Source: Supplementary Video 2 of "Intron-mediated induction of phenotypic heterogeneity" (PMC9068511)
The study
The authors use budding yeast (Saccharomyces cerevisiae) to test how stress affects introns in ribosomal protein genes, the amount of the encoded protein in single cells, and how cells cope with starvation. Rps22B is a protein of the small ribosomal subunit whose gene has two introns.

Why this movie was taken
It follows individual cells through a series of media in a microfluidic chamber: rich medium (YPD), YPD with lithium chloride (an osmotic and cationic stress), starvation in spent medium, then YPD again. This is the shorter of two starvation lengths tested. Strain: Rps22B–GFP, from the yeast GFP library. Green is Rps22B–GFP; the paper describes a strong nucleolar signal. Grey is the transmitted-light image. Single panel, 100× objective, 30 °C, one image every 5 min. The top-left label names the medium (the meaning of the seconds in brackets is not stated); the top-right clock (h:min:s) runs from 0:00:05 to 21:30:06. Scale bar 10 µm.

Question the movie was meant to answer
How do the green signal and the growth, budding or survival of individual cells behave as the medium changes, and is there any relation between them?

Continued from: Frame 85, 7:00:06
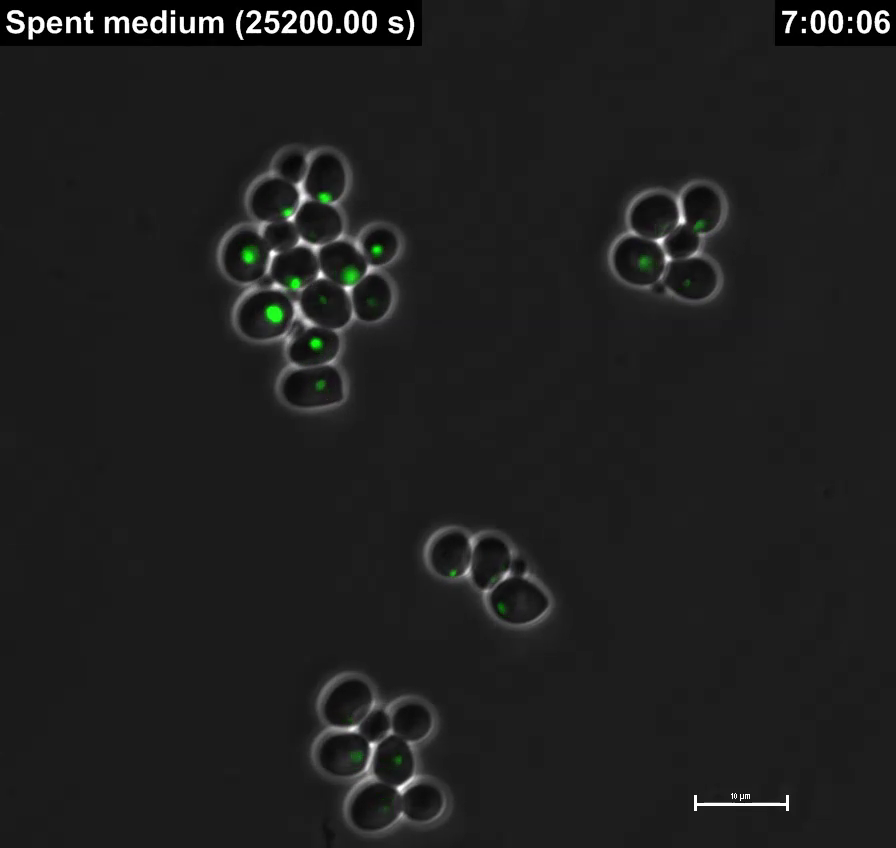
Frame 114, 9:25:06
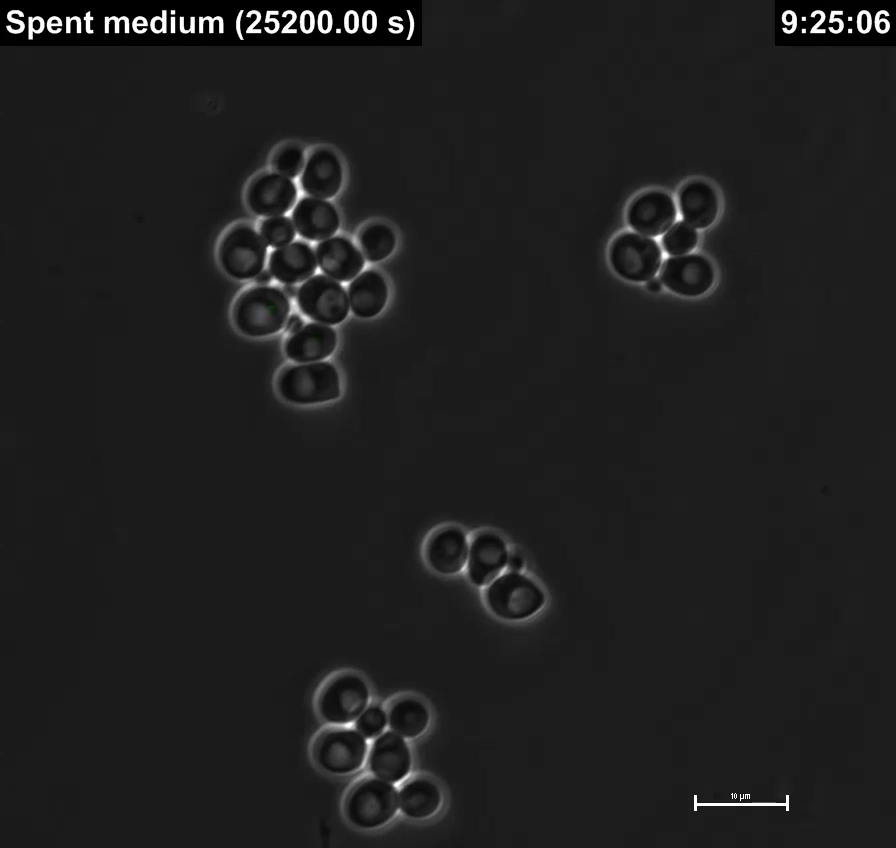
Starvation halts growth and nearly empties the visible nucleolar pool of Rps22B–GFP. Existing buds barely enlarge, including the tiny ones in the isolated and tapered families, and no new bud or nucleolar division is evident, so neither dilution nor partitioning explains the loss. The dimming at 7:00 therefore began a sustained decline rather than a passing focus shift. Most spots are faint or gone by 7:25–7:50, while the brightest cell, at the lower left of the pair's cluster, stays visible past 8:35 and keeps a trace at 9:25. Brighter cells may simply take longer to fall below display threshold.

Low TORC1 activity probably cuts rRNA and ribosomal protein production, while Rps22B is exported or degraded; acidification could also dim GFP. Darkness does not mean the cytoplasmic ribosomes are gone.

Pale compartments, probably vacuoles, become clearer, and dark inclusions appear inside the formerly dim inner cell's. Autophagy could contribute, as could optical changes with the medium. Outlines stay intact, but survival awaits refeeding.

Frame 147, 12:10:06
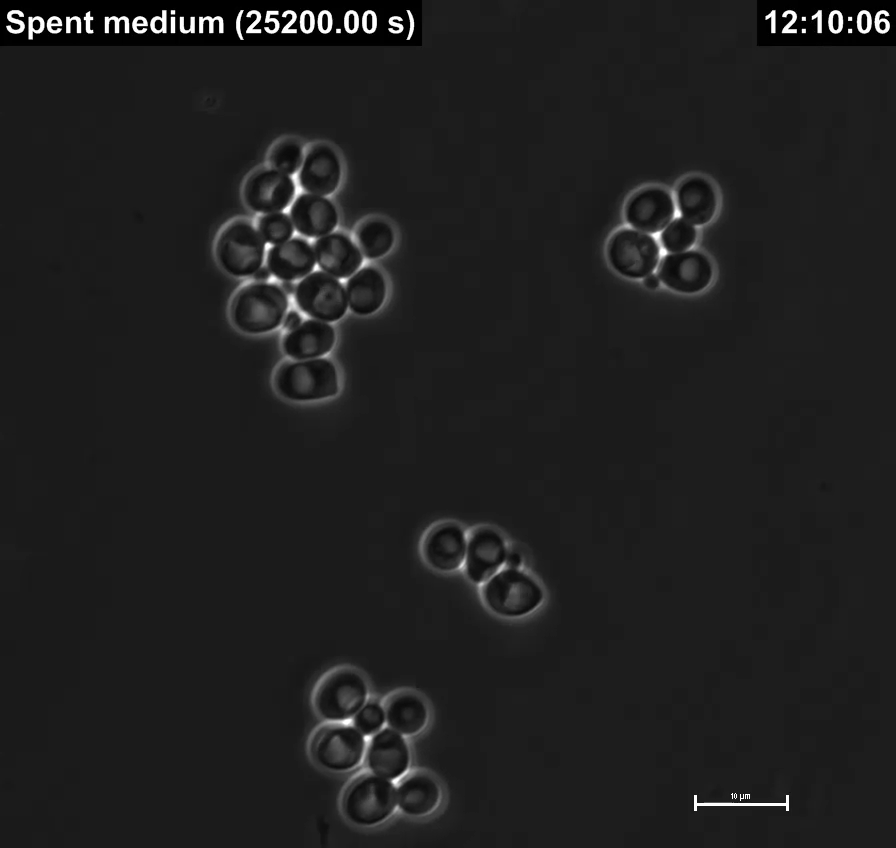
The cells have settled into a non-growing starved state, and the last visible nucleolar Rps22B–GFP disappears. The bright lower-left cell in the pair's cluster and the cell below it are the last two to keep any signal. It sinks to the edge of detection by about 9:35, barely changes after that, and is absent from both at 10:25; the unchanging late traces may be video compression rather than protein. No bud enlarges or appears, including the tiny ones, so the loss still cannot be explained by dilution or partitioning. The slow tail in these two cells suggests a larger starting pool, or export and turnover outlasting new supply, though bleaching or acid quenching could contribute.

Vacuoles keep changing while growth is stopped. In the formerly dim inner cell, dark inclusions repeatedly shift position, implying a fluid lumen; they could be polyphosphate granules or autophagic bodies, but such drifting needs no metabolism and does not prove viability. The isolated family's lower-left cell has a grainy vacuole by about 11:00, and several others look irregular by 12:10. With every nucleolus dark and all cells intact, Rps22B–GFP at this stage cannot predict which will recover.

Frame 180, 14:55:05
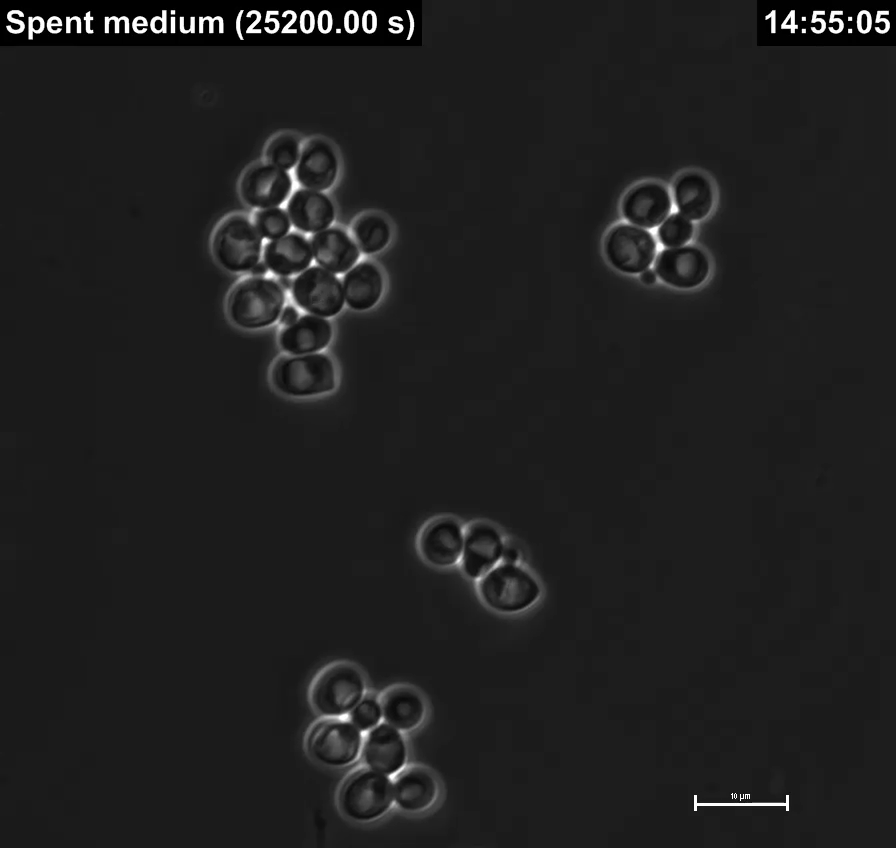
The cells hold the same arrested, non-growing state nearly eight hours into starvation: no bud enlarges or appears, and no nucleolar Rps22B–GFP returns. The tiny buds on the isolated and tapered families and in the pair's cluster stay as they were at the switch. In other work, yeast running out of nutrients gradually tend to finish division and rest unbudded in G1, whereas abrupt loss can stop them elsewhere in the cycle. These small buds suggest that some cells stopped after committing to division, probably for lack of energy or building material.

The only clear activity is inside vacuoles. In the formerly dim inner cell, the dark inclusions keep changing position, sometimes as one body and sometimes as two, and are less distinct by 14:55; they may be moving through focus rather than dissolving. No cell visibly collapses or bursts, but intact outlines cannot separate quiescent cells from dead ones, so refeeding remains the test.

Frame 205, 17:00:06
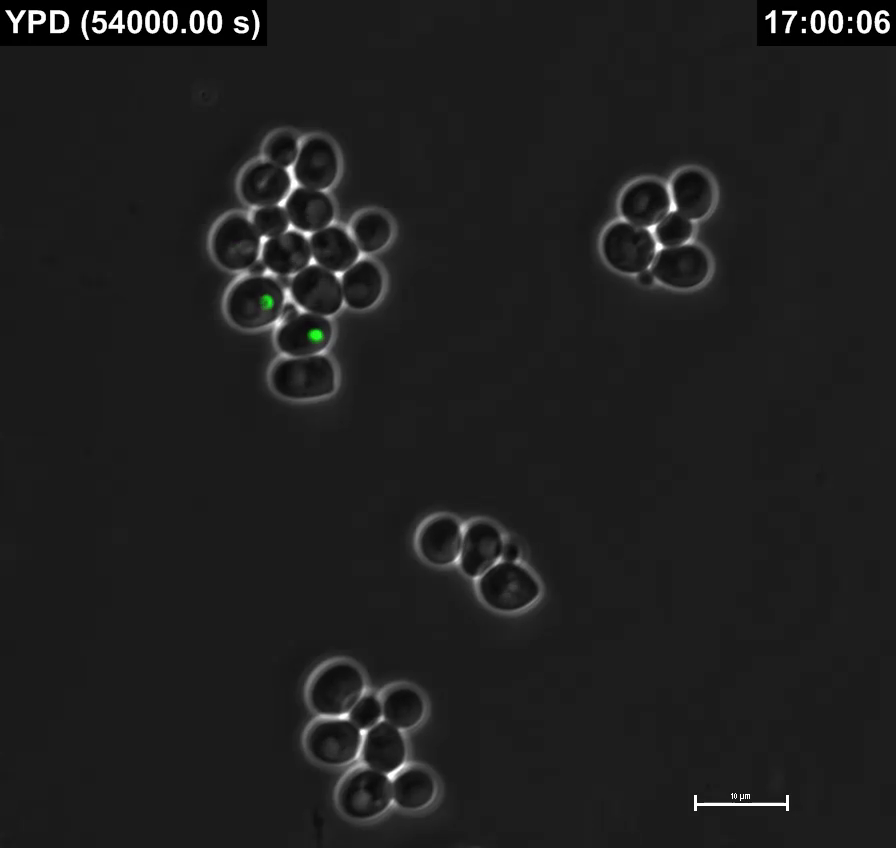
Refeeding at 15:00 restarts clear Rps22B–GFP accumulation in only two cells, both in the pair's cluster. The second cell from the bottom regains a nucleolar spot by 15:45 and its lower-left neighbour by 16:05. Both spots brighten through 17:00, the latter becoming crescent-like, a typical yeast nucleolar shape; a third cell, at the outer left, may show a trace by 16:55. Nutrients are known to reactivate TORC1 and transcription of rRNA and ribosomal protein genes. The lag of about 45–65 minutes and gradual rise fit new transcription, splicing, translation and import better than GFP simply recovering from acid quenching, which should take minutes.

These are the two cells that kept nucleolar signal longest in starvation, so a high earlier level may favour recovery, but two mother-and-daughter neighbours cannot establish that.

Neither cell has clearly grown or resumed budding, suggesting that ribosome production restarts before division. In the wholly dark families, however, outlines already widen by a few per cent, a first hint that some silent cells are alive. Vacuoles lose contrast across all families within the first half hour, which may be the medium's optics as much as revival. Dark cells could be slow to recover, dead, or relying on Rps22A.

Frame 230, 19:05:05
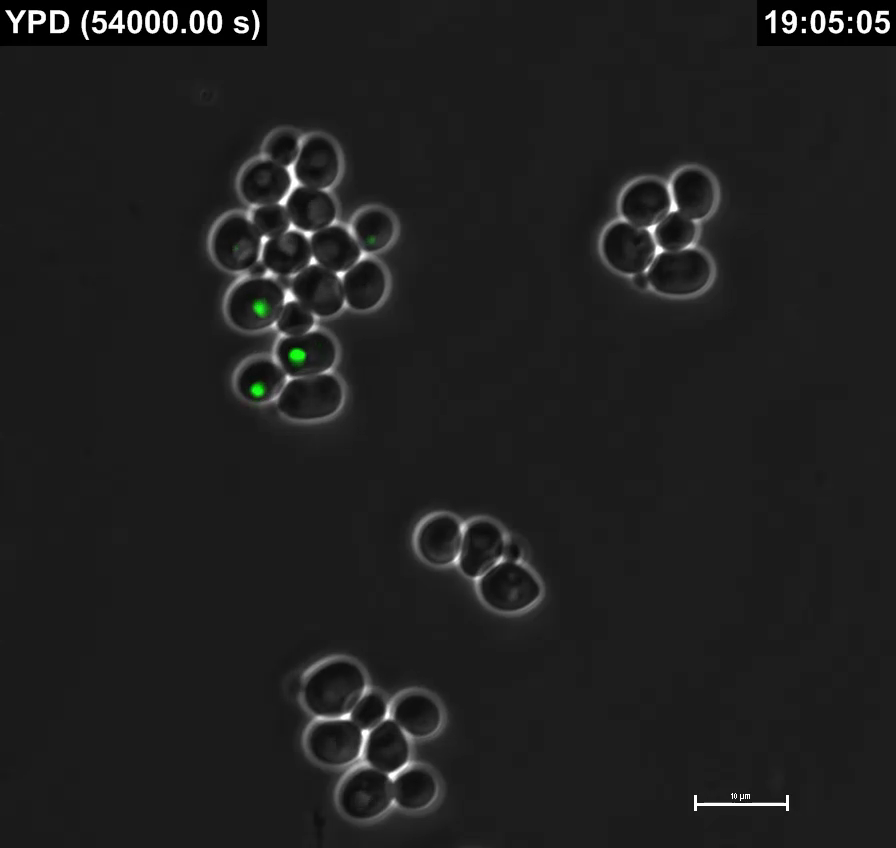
Recovery now extends from nucleolar refilling to division. The pair cluster's second cell from the bottom, first to regain Rps22B–GFP, starts a new bud at about 17:40–17:45. Its nucleolus extends into the neck at 18:25, and the daughter has its own spot by 18:30, brightening by 19:05. That is about 45–50 minutes after budding, close to the original YPD pace, so once this cell had rebuilt, starvation left no obvious delay. A tiny bud arrested between it and its bright lower-left neighbour resumes growth, probably the neighbour's, though it still has no nucleolar spot.

Two more cells in this cluster recover weakly: the outer left cell's spot, a trace until about 17:30, is clear by 17:45 and then fluctuates, while a right-hand cell gains a faint one from about 18:05.

Dark cells are alive too. One cell each in the isolated and lowest families visibly enlarges, and the lowest family's upper-left cell may be budding. Even the tapered family, without any signal or new bud, has an outline about 7% larger in area than at refeeding. High Rps22B–GFP goes with early division here, but growth does not require a visible spot; Rps22A or sub-threshold Rps22B could suffice.

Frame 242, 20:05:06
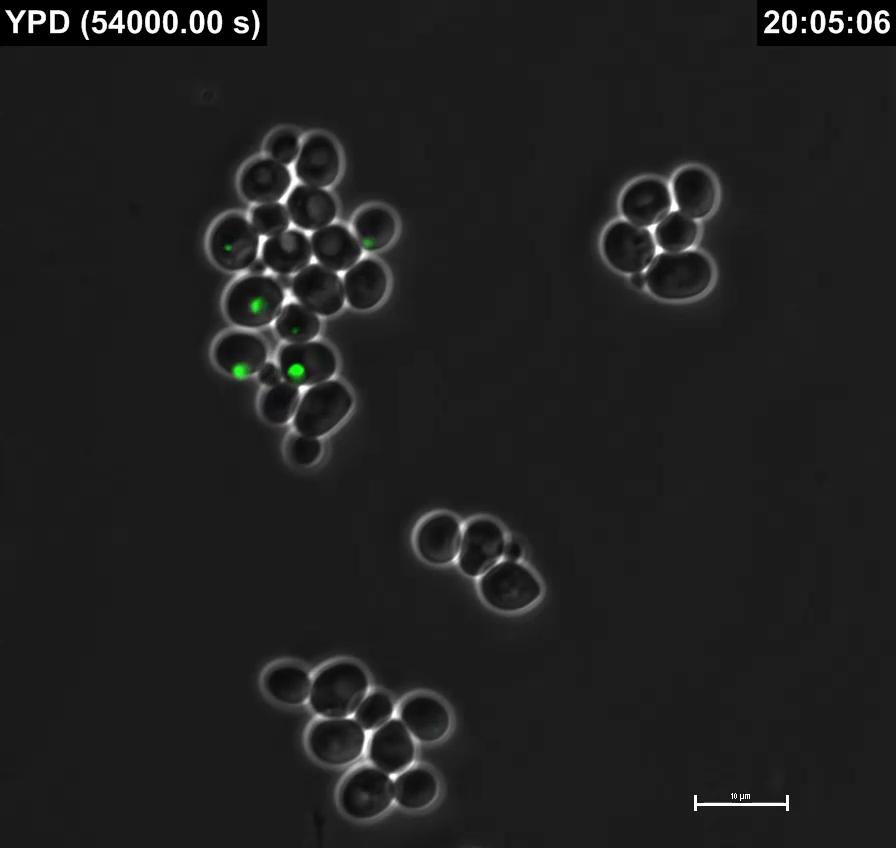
Recovery has become full proliferation in the lower part of the pair's cluster, and two cells without visible Rps22B–GFP are dividing too. The bright cell left of the first recoverer finishes the division starvation had interrupted: its nucleolus leans toward the revived bud from about 19:15 to 19:25, dims by 19:35, and the bud shows a faint spot by 19:40–19:45. This is partitioning again, and it supports that cell as the bud's mother. Two more buds appear among the bright cells, one by 19:30 and a tiny one by 20:05, probably from the first recoverer and its daughter.

The dark bottom cell buds by 19:15, and the lowest family's upper-left cell is confirmed to be budding. Both buds enlarge quickly yet stay dark, so these cells make enough protein to grow, perhaps using Rps22A, inherited ribosomes or undetected Rps22B. A visible nucleolar pool may favour early recovery but is not required for it.

The weak spots in the outer-left and right-hand cells fluctuate. The tapered family still shows no signal and no new bud, but its outline is now about 10% larger in area than at refeeding, so it is growing slowly rather than dead.

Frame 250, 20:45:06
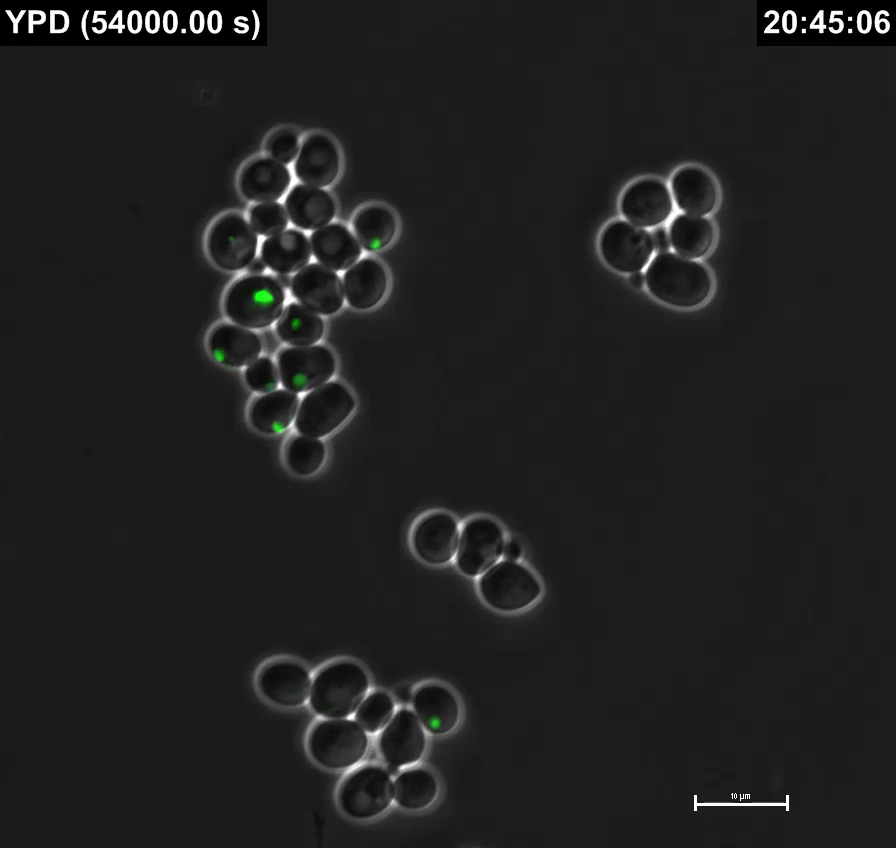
The recovered lineage in the pair's cluster is back on a YPD-like cycle, while recovery spreads to other families. The first recoverer's nucleolus reaches through the neck of its newer bud at 20:15; by 20:20 the mother's spot is smaller and the bud has one, about 50 minutes after budding. The bright cell to its left stretches its nucleolus at 20:30, then dims, and its bud, tiny at 20:05, has a faint spot by 20:40. The left-hand mother that divided around 19:40 rebuilds a large nucleolus, so renewed synthesis and import outpace partitioning.

In the lowest family, two cells that were dark since starvation regain signal. A right-hand cell gains a faint spot by 20:10 that brightens, and a small bud appears beside it by 20:45. The upper-left cell, which budded while dark, shows a faint spot at 20:10; it lies nearer the bud at 20:35, and the bud itself has one at 20:40, which would fit a nuclear division, though the mother's own share is not seen then. A bud also emerges in the wholly dark isolated family by 20:45, again showing that division does not require a visible spot. Recovery is therefore staggered by hours. The tapered family keeps enlarging slowly, without signal or a new bud.

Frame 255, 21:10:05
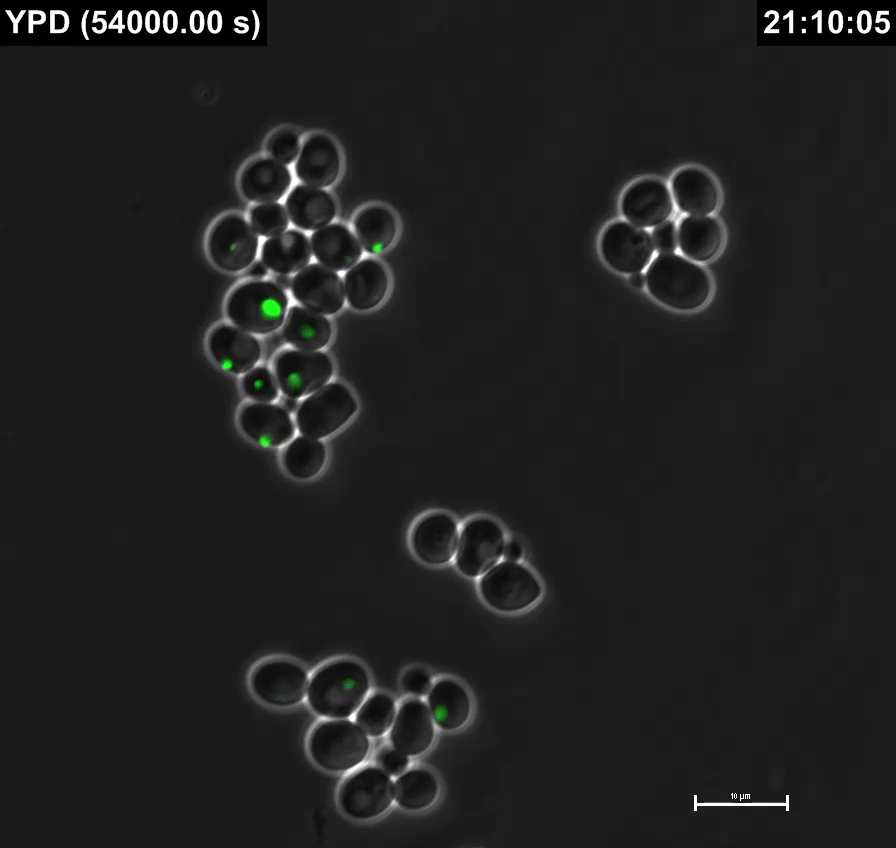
Growth and nucleolar refilling can restart in either order. The lowest family's upper-left cell, which budded about two hours before its bud showed any Rps22B–GFP, now refills visibly: its spot reappears at 20:50–20:55 away from the bud and brightens by 21:10. Its large bud shows its own spot from 20:50 to 21:05, then nearly loses it, perhaps by moving out of focus. Mother and bud on separate spots fit a completed nuclear division, with each nucleolus then refilling on its own; both were too faint beforehand to tell how the material was shared. A visible pool can therefore follow budding rather than permit it.

In the same family, the right-hand cell's bud enlarges, and another bud grows between the middle and bottom cells. The isolated family's bud also expands, nudging its neighbour aside, still without signal in any cell.

In the pair's cluster, the newest daughter's spot brightens by 20:55 and the left-hand mother's nucleolus grows brightest of all, consistent with strong ribosome assembly. A new bud probably emerges beside the first recoverer by 21:10. The tapered family, six hours after refeeding, is about 16% larger in outline and its cells stay dark and intact in transmitted light, so it is alive and growing, but has not resumed budding.

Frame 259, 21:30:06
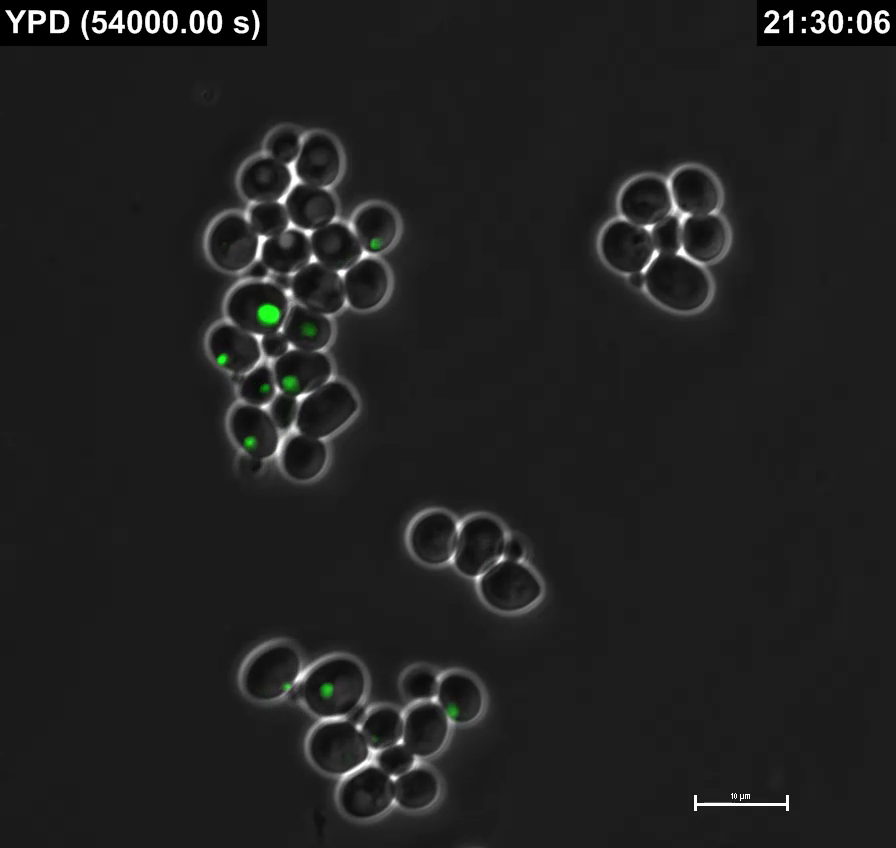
The recovered lineages keep refilling nucleoli and starting new cycles. In the lowest family, the upper-left cell's daughter shows its spot again at 21:15, so its earlier disappearance was probably a shift out of focus. By 21:25 the daughter swings outward, consistent with the neck having been cut, and a tiny new bud sits near the junction by 21:30. Its mother's spot brightens, and a formerly dark middle cell gains a faint one by 21:25.

In the pair's cluster, a bright lower-left cell buds by 21:25, the bud just below the first recoverer enlarges, and another emerges beside the large bright mother from about 21:15. The isolated family's bud keeps growing without signal. The tapered family, still without signal, ends about 18% larger in area than at refeeding, while the tiny bud it carried into starvation stays small.

Overall, cells regaining nucleolar Rps22B–GFP early led proliferation, but dark cells also grew, and some divided before refilling. All four families were alive and none visibly lysed. The signal therefore seems to track the pace of renewed ribosome production rather than permit survival. One short movie cannot show cause, and the slowest cells may yet resume budding.

